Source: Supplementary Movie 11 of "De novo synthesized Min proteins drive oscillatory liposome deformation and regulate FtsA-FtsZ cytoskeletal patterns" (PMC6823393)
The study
The authors make E. coli Min proteins from their genes in a cell-free system (PURE system) and test how they behave on flat supported lipid bilayers and inside liposomes. They also combine them with the division proteins FtsZ and FtsA; FtsA anchors FtsZ to the membrane. There are no living cells.

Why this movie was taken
It is the condition without MinC, the Min protein that inhibits FtsZ polymerization. FtsA, and MinD with MinE, were made in separate cell-free reactions (3 h, 37 °C), then mixed with purified FtsZ-Alexa647 (3 µM), GTP and ATP and placed on a DOPC/DOPG bilayer. After a title card, there is one greyscale panel, a laser scanning confocal view of the bilayer at 37 °C (×100 objective). The signal is FtsZ-Alexa647: brighter means more FtsZ. FtsA, MinD and MinE are not shown. Scale bar 10 µm. The frame interval and total duration are not given, and no clock is visible in the frames supplied.

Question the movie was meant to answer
How is FtsZ distributed on the membrane when MinD and MinE are present without MinC, and does this distribution change over time?

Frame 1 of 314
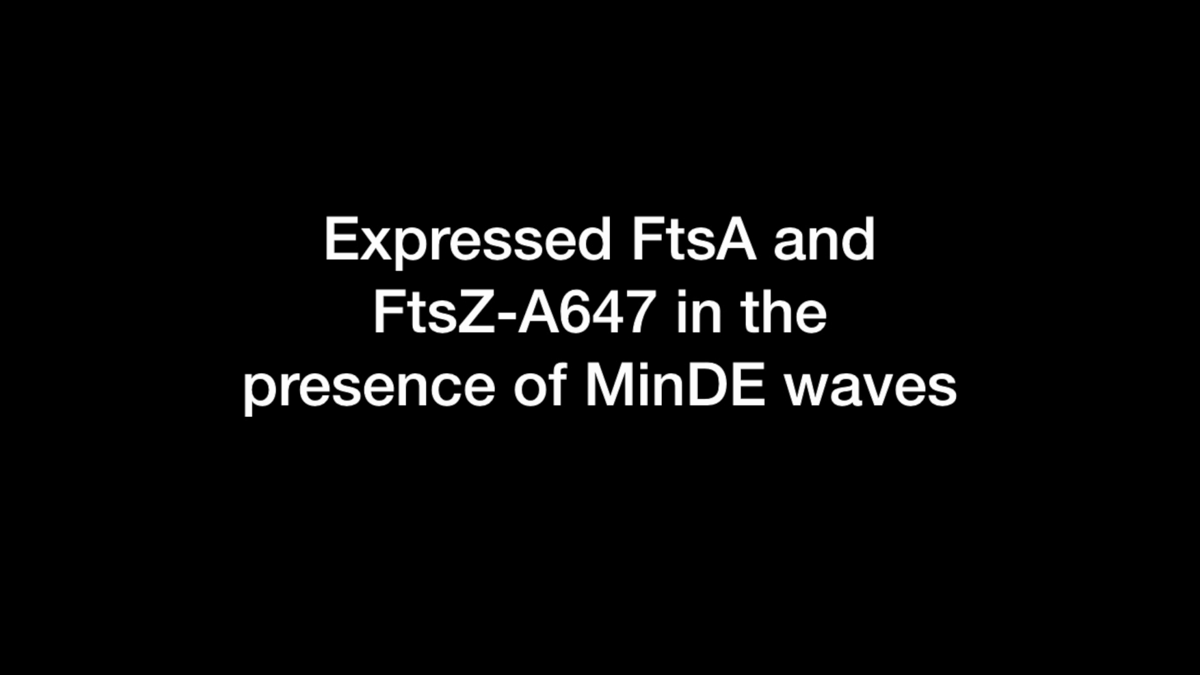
The system is a rebuilt piece of the E. coli division machinery, working on a flat DOPC/DOPG bilayer. FtsZ, a tubulin-like GTPase, polymerizes with GTP into protofilaments that constantly exchange subunits. It cannot bind lipid itself, so FtsA tethers it to the membrane through an amphipathic helix, and FtsA-bound filaments are known to bundle and treadmill. MinD binds the anionic membrane as an ATP dimer and recruits MinE, which triggers ATP hydrolysis and releases MinD; from other work, this cycle of attachment and detachment organizes into travelling waves on bilayers. In cells, MinC rides on MinD and blocks FtsZ assembly near the poles.

With MinC left out, the experiment asks whether MinDE alone can rearrange FtsZ. If the inhibitor were essential, FtsZ-FtsA should form a network indifferent to the waves. If MinD competes for membrane or pushes FtsA aside, FtsZ should thin where MinD is dense and recover behind it, and the FtsZ signal would carry moving bands.

The state of the membrane is still unknown: this frame is a title card naming expressed FtsA, FtsZ-A647 and MinDE waves. Because only FtsZ is labelled, any Min wave will have to be inferred from FtsZ's response.

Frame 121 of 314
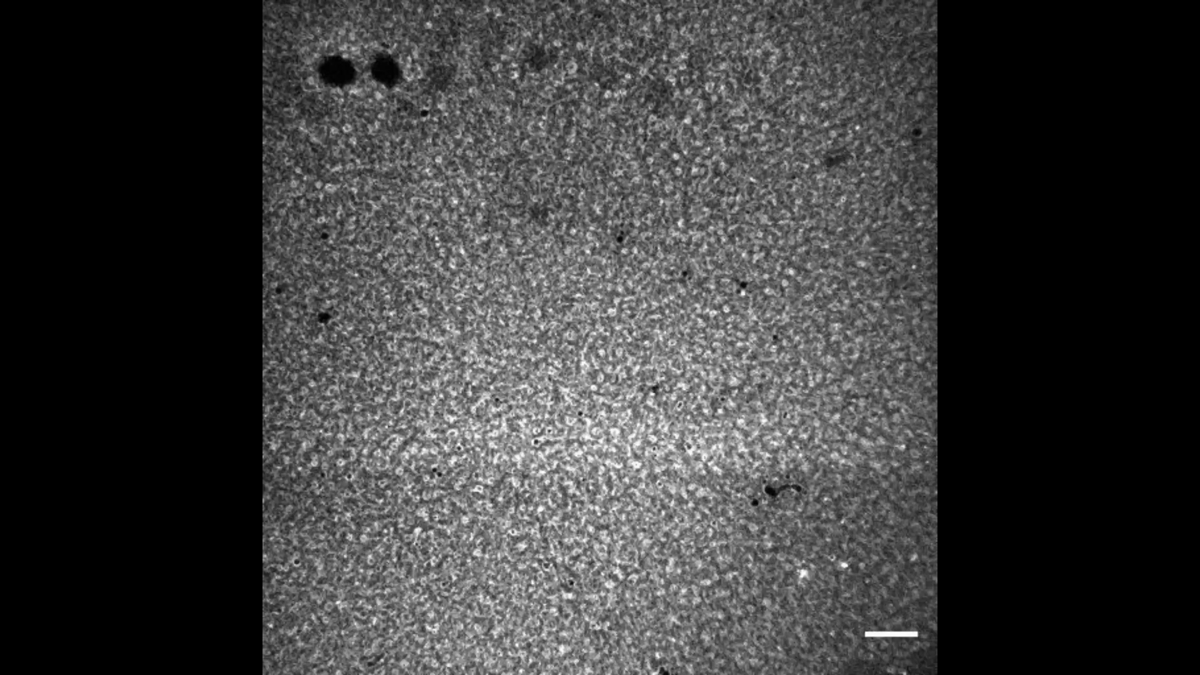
FtsZ has assembled into a dense, membrane-bound network, so FtsA made in the cell-free reaction is evidently working as its anchor. Short, curved bundles cover nearly the whole bilayer, and many close into rings roughly 1–2 µm across. In other FtsA-FtsZ reconstitutions, such swirls and rings arise when intrinsically curved protofilaments treadmill by GTP turnover while FtsA holds them loosely enough to keep reorganizing. Treadmilling cannot be judged from this single view.

FtsZ is absent from a few sharp round patches, probably defects in the bilayer or places where it is missing, which fits a signal that depends on membrane.

MinD and MinE have not prevented assembly. FtsZ is somewhat denser through the middle and lower part of the field and thinner toward the lower right, without a clear band edge. This could be a broad Min-driven gradient or uneven illumination; only movement of the denser zone would point to a wave.

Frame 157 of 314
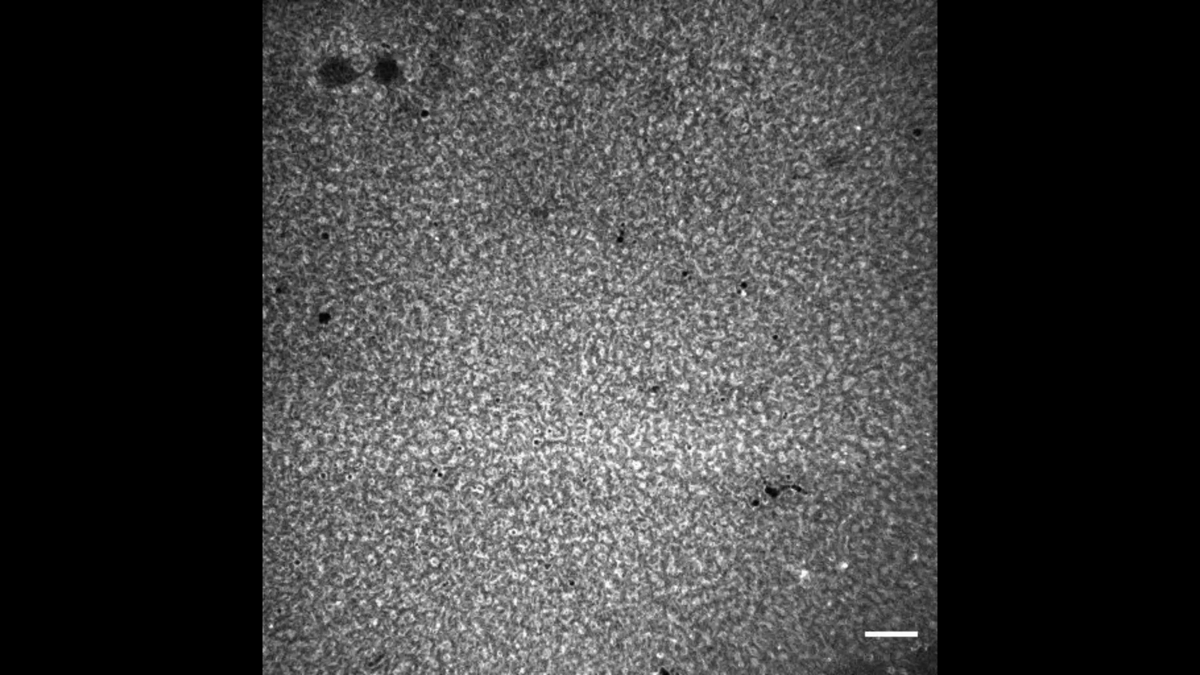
A shallow wave of FtsZ loss and return crosses the FtsZ-FtsA network, which keeps its ring-and-bundle organization. FtsZ is thinnest on the left flank near frame 136, in the centre near 147 and in the upper centre near 155, by which time the left flank has refilled. FtsZ differs by only about 11–15% between trough and following crest, over tens of micrometres and without a sharp front. This ordered travel fits a MinDE wave, with MinD probably lowering FtsA-FtsZ occupancy as it passes. The denser zone across the middle stays put, so that part of the gradient is more likely uneven illumination.

Many small bundles remodel, as subunit exchange would produce, but much of the pattern of rings and bundles is still recognizable after the trough. Treadmilling still cannot be resolved.

FtsZ also begins to enter the two large empty patches, each 6–7 µm across, from about frame 149, in one patch slightly before the other and across nearly their whole area. The bilayer there has probably started to repair, or protein is adsorbing to the exposed surface. Smaller defects remain empty, which argues against a simple focus change.

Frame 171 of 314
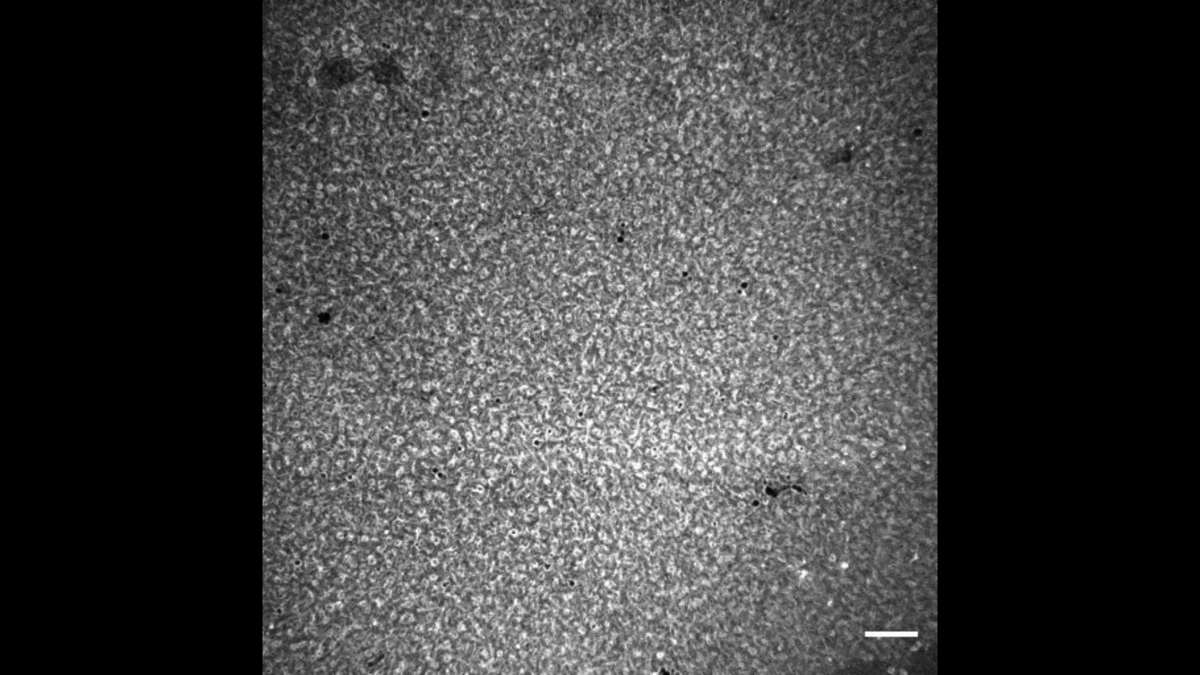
The low-FtsZ band moves on toward the upper right while the network behind it refills. FtsZ rises toward a crest in the upper centre, where it had been thin, and the trough reaches the upper right near frame 168. At the same time the left flank thins again, about 34 frames after its previous trough, so one full cycle has now passed there. A travelling and repeating change of this kind fits a MinDE wave locally lowering FtsA-FtsZ occupancy, although MinD is unlabelled. The effect is modest: bundles dim without disappearing, and rings remain in the trough.

The two large patches gain FtsZ until they hold a little under half the density of their surroundings, but they stay smoother than the network around them. Repair of the bilayer followed by FtsA-FtsZ binding, or adsorption to the exposed surface, could each explain this. A small faint patch near the right edge loses FtsZ as the trough reaches that part of the membrane, so it may be a spot where FtsZ is weakly held and easily displaced. The compact holes barely change, as defects in the bilayer would behave.

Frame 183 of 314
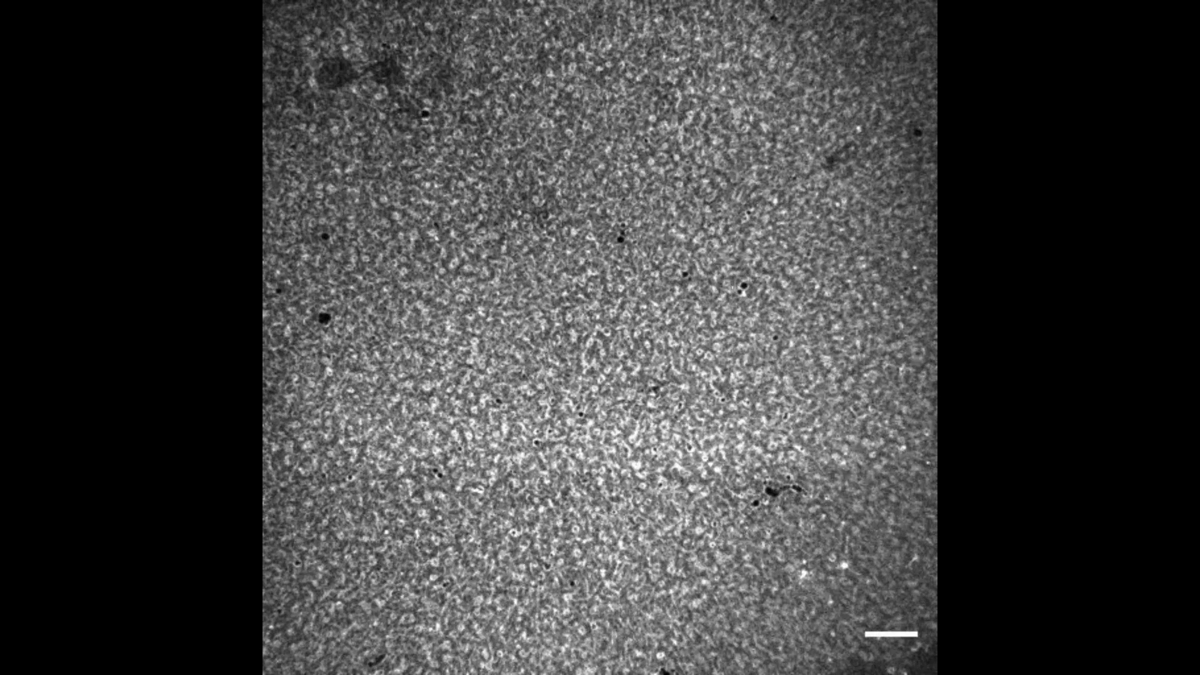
FtsZ recovers on the left flank while it thins further inward, through the upper left and centre, as the next trough crosses the membrane. This follows the order of the previous trough, and illumination or focus would not easily restore one region while dimming its neighbour. A MinDE wave is therefore the likely driver: a MinD-rich band probably competes with FtsA for membrane and lowers FtsZ occupancy, and FtsA-FtsZ rebinds once MinE has released MinD. In a later study of the same proteins, low-amplitude FtsZ waves ran opposite to labelled MinD without MinC (PMC9262947). Here the Min proteins are unseen, so this remains an inference.

Bundles and rings stay visible inside the trough, and many persist in place as it passes while finer bundles rearrange. The network is therefore modulated, not dismantled and rebuilt.

The small patch near the right edge regains FtsZ now that the earlier trough has left that area, as a reversible loss tied to the wave would. The two large patches pause at about half the density around them, and compact holes remain empty.

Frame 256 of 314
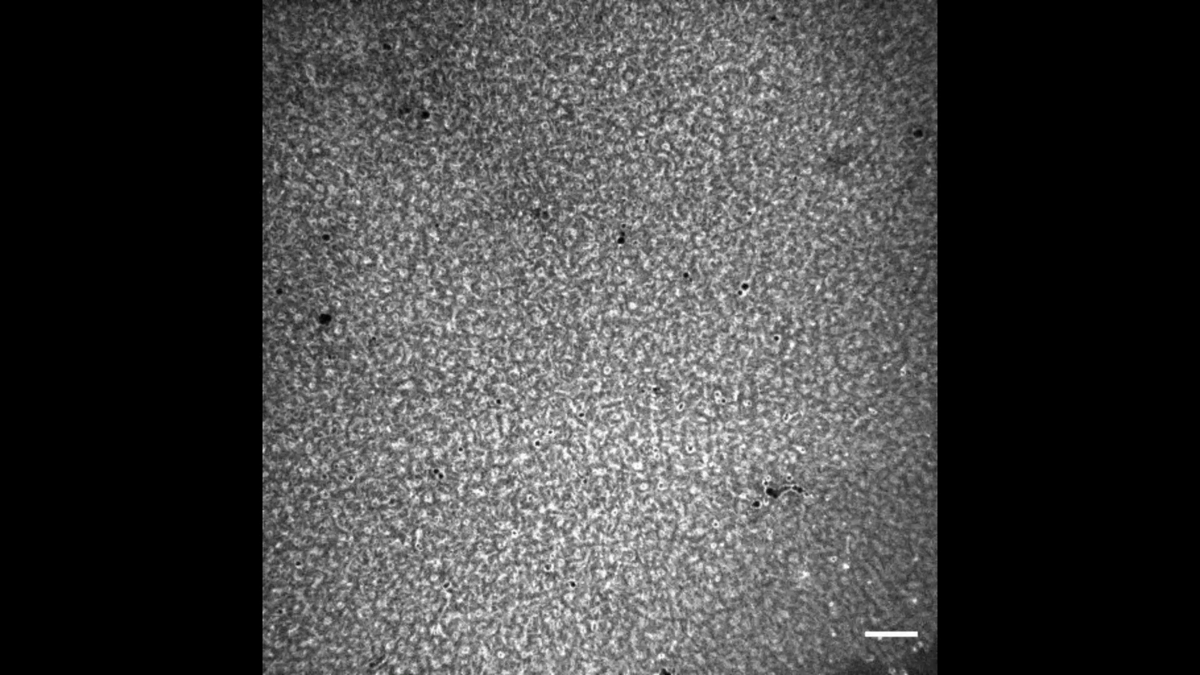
The FtsZ-FtsA network is modulated by repeated waves without being dismantled. About two full cycles pass: FtsZ thins on the left flank near frames 203 and 235, and the upper centre follows with troughs near 191, 226 and, just beginning, 256. Each region therefore repeats about every 30–40 frames. The fronts spread toward the upper right in the upper part of the field and down and to the right below, curling round a point near the left edge. This is a spiral-like rotating wave with a wavelength of roughly 60–160 µm, comparable to or longer than the field. Planar and rotating spiral waves are known for Min proteins on bilayers with FtsA-FtsZ (PMC9262947), so MinDE is the probable driver, although MinD is still unseen. FtsZ falls only about 5–9% from crest to trough, which suggests that MinDE redistributes membrane-bound FtsZ without MinC, but only weakly here.

The bundles themselves lose little contrast in the troughs, so most of the loss seems to come from the fainter FtsZ between them. Many rings and bundles keep their places across the two waves while others remodel.

The two large patches now carry ring-and-bundle texture, filling from rim to middle, so bilayer repair is much more likely than adsorption. The faint spot in the upper centre opens and fills with each wave, while several compact holes persist.

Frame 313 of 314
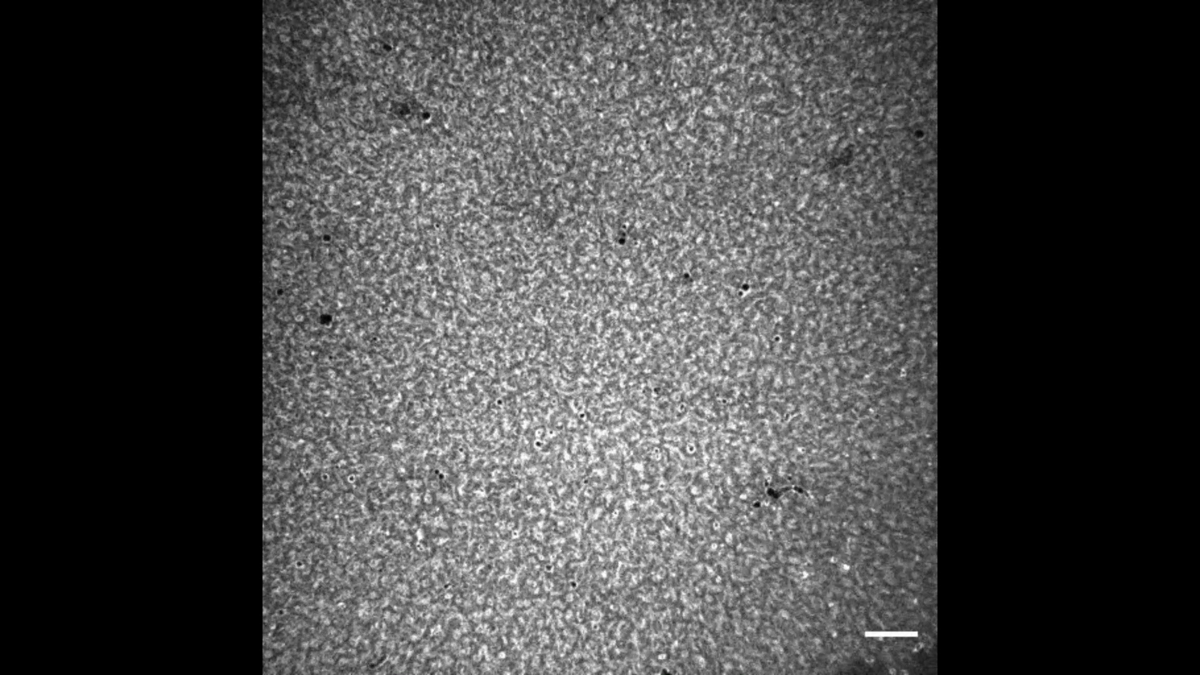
FtsZ goes through about one and a half more cycles of thinning and recovery while remaining a continuous network. The upper centre is thin near frame 263, full near 282, thin again near 300, and refilling at the end. In the upper left, FtsZ-FtsA bundles refill into a small denser zone while a trough lies just inward of it. The point round which the fronts curl has shifted up and inward to this zone, and from there the trough spreads right and downward. The unchanged rhythm supports a self-sustaining MinDE spiral, with MinD probably competing with FtsA for membrane, although MinD remains unseen.

Faint gaps follow the local wave. The one in the upper centre fills, reopens as the trough arrives and fills again, and the patch near the right edge dims near frame 278 and again by the end, when troughs reach that side. They are probably spots where FtsA-FtsZ binding is weak and easily displaced. Another gap, beside a compact hole in the upper left, widens without following the wave and may be a growing membrane defect. The compact holes stay empty throughout, as true defects would.

Many rings and bundles again keep their places, and coverage persists. Without MinC, MinDE apparently modulates FtsZ density but does not clear it here.

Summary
The system couples a dynamic FtsZ network to a likely Min wave. FtsZ, polymerized with GTP and tethered by FtsA, forms curved bundles and 1–2 µm rings across the bilayer. In other reconstitutions such rings treadmill; that is not resolved here. MinD, bound to ATP, should occupy the same anionic membrane until MinE releases it.

Frames 1–120 are a title card; no time scale is given. The network is already mature at frame 121, so its assembly is not seen. A shallow FtsZ wave then crosses the field about five times by frame 313, repeating every 35–40 frames in most regions. In the upper centre the troughs fall near frames 155, 191, 226, 263 and 300; lower in the field they fall near 147, 186, 227 and 267. Each trough starts on the left flank and reaches the upper right about 32 frames later. The fronts curl round a point near the left edge, which later moves up and inward, as in a rotating spiral. The wavelength is mostly 60–160 µm, so the 135 µm field holds only about one to two waves. FtsZ was probably partly displaced by MinD competing with FtsA, then rebound. Two large empty patches gain FtsZ from about frame 149 and carry network by frame 256, probably after bilayer repair.

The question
Answered for FtsZ, but not for its cause. Without MinC, FtsZ covers nearly the whole membrane as a ring-and-bundle network, and its density changes over time as a regular travelling wave, with FtsZ falling about 5–10% from crest to trough. No region is swept clear except small, weakly covered spots. The regular rhythm and ordered travel make illumination or focus an unlikely cause and fit MinDE waves acting on FtsA-anchored FtsZ. MinD is unseen and there is no view without MinDE. A later study with labelled MinD found similar low-amplitude FtsZ waves running opposite to MinDE without MinC, found no recruitment of FtsZ by MinD alone, and saw MinDE pattern FtsA without FtsZ (PMC9262947). In the companion movie with MinC, FtsZ forms much higher-contrast bands, with crests about 1.8–2.8 times the troughs. Period and speed in real time cannot be measured. The signal also rises slowly, by about a fifth in the upper left but only a few percent at the right, perhaps from continued binding or a focus change. The fixed denser middle is probably uneven illumination.

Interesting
First, the troughs take more from the fainter FtsZ between bundles than from the bundles: the mean signal falls 5–10% while bundle contrast falls 0–5%, and the bundle pattern is still largely recognizable one period later. The MinD-rich band may displace mainly short, loosely anchored filaments while multiply anchored bundles stay. Out-of-focus or unbound FtsZ could contribute to the faint signal. Moderately sure; imaging labelled FtsA, MinD and FtsZ together, with single-molecule dwell times, would test it.

Second, faint gaps open and close with the local wave. The upper-centre spot tracks its surroundings closely, and the one near the right edge follows more loosely; they differ in timing because the wave reaches them at different moments. These may be sites of weak FtsA binding that amplify a passing wave. A third gap, in the upper left, widens independently. A lipid dye with labelled MinD would separate weak binding from membrane loss.

Third, FtsZ fills the large patches in two steps: a smooth rise to about half the surrounding density within some 20 frames, nearly at once across each patch, then a slow gain of network over more than 100 frames that runs from rim to middle. A bilayer may form first and bundles grow in later, though adsorption before repair is possible for the first step. Low confidence; fluorescent lipid with photobleaching recovery would show whether a fluid bilayer arrives first.

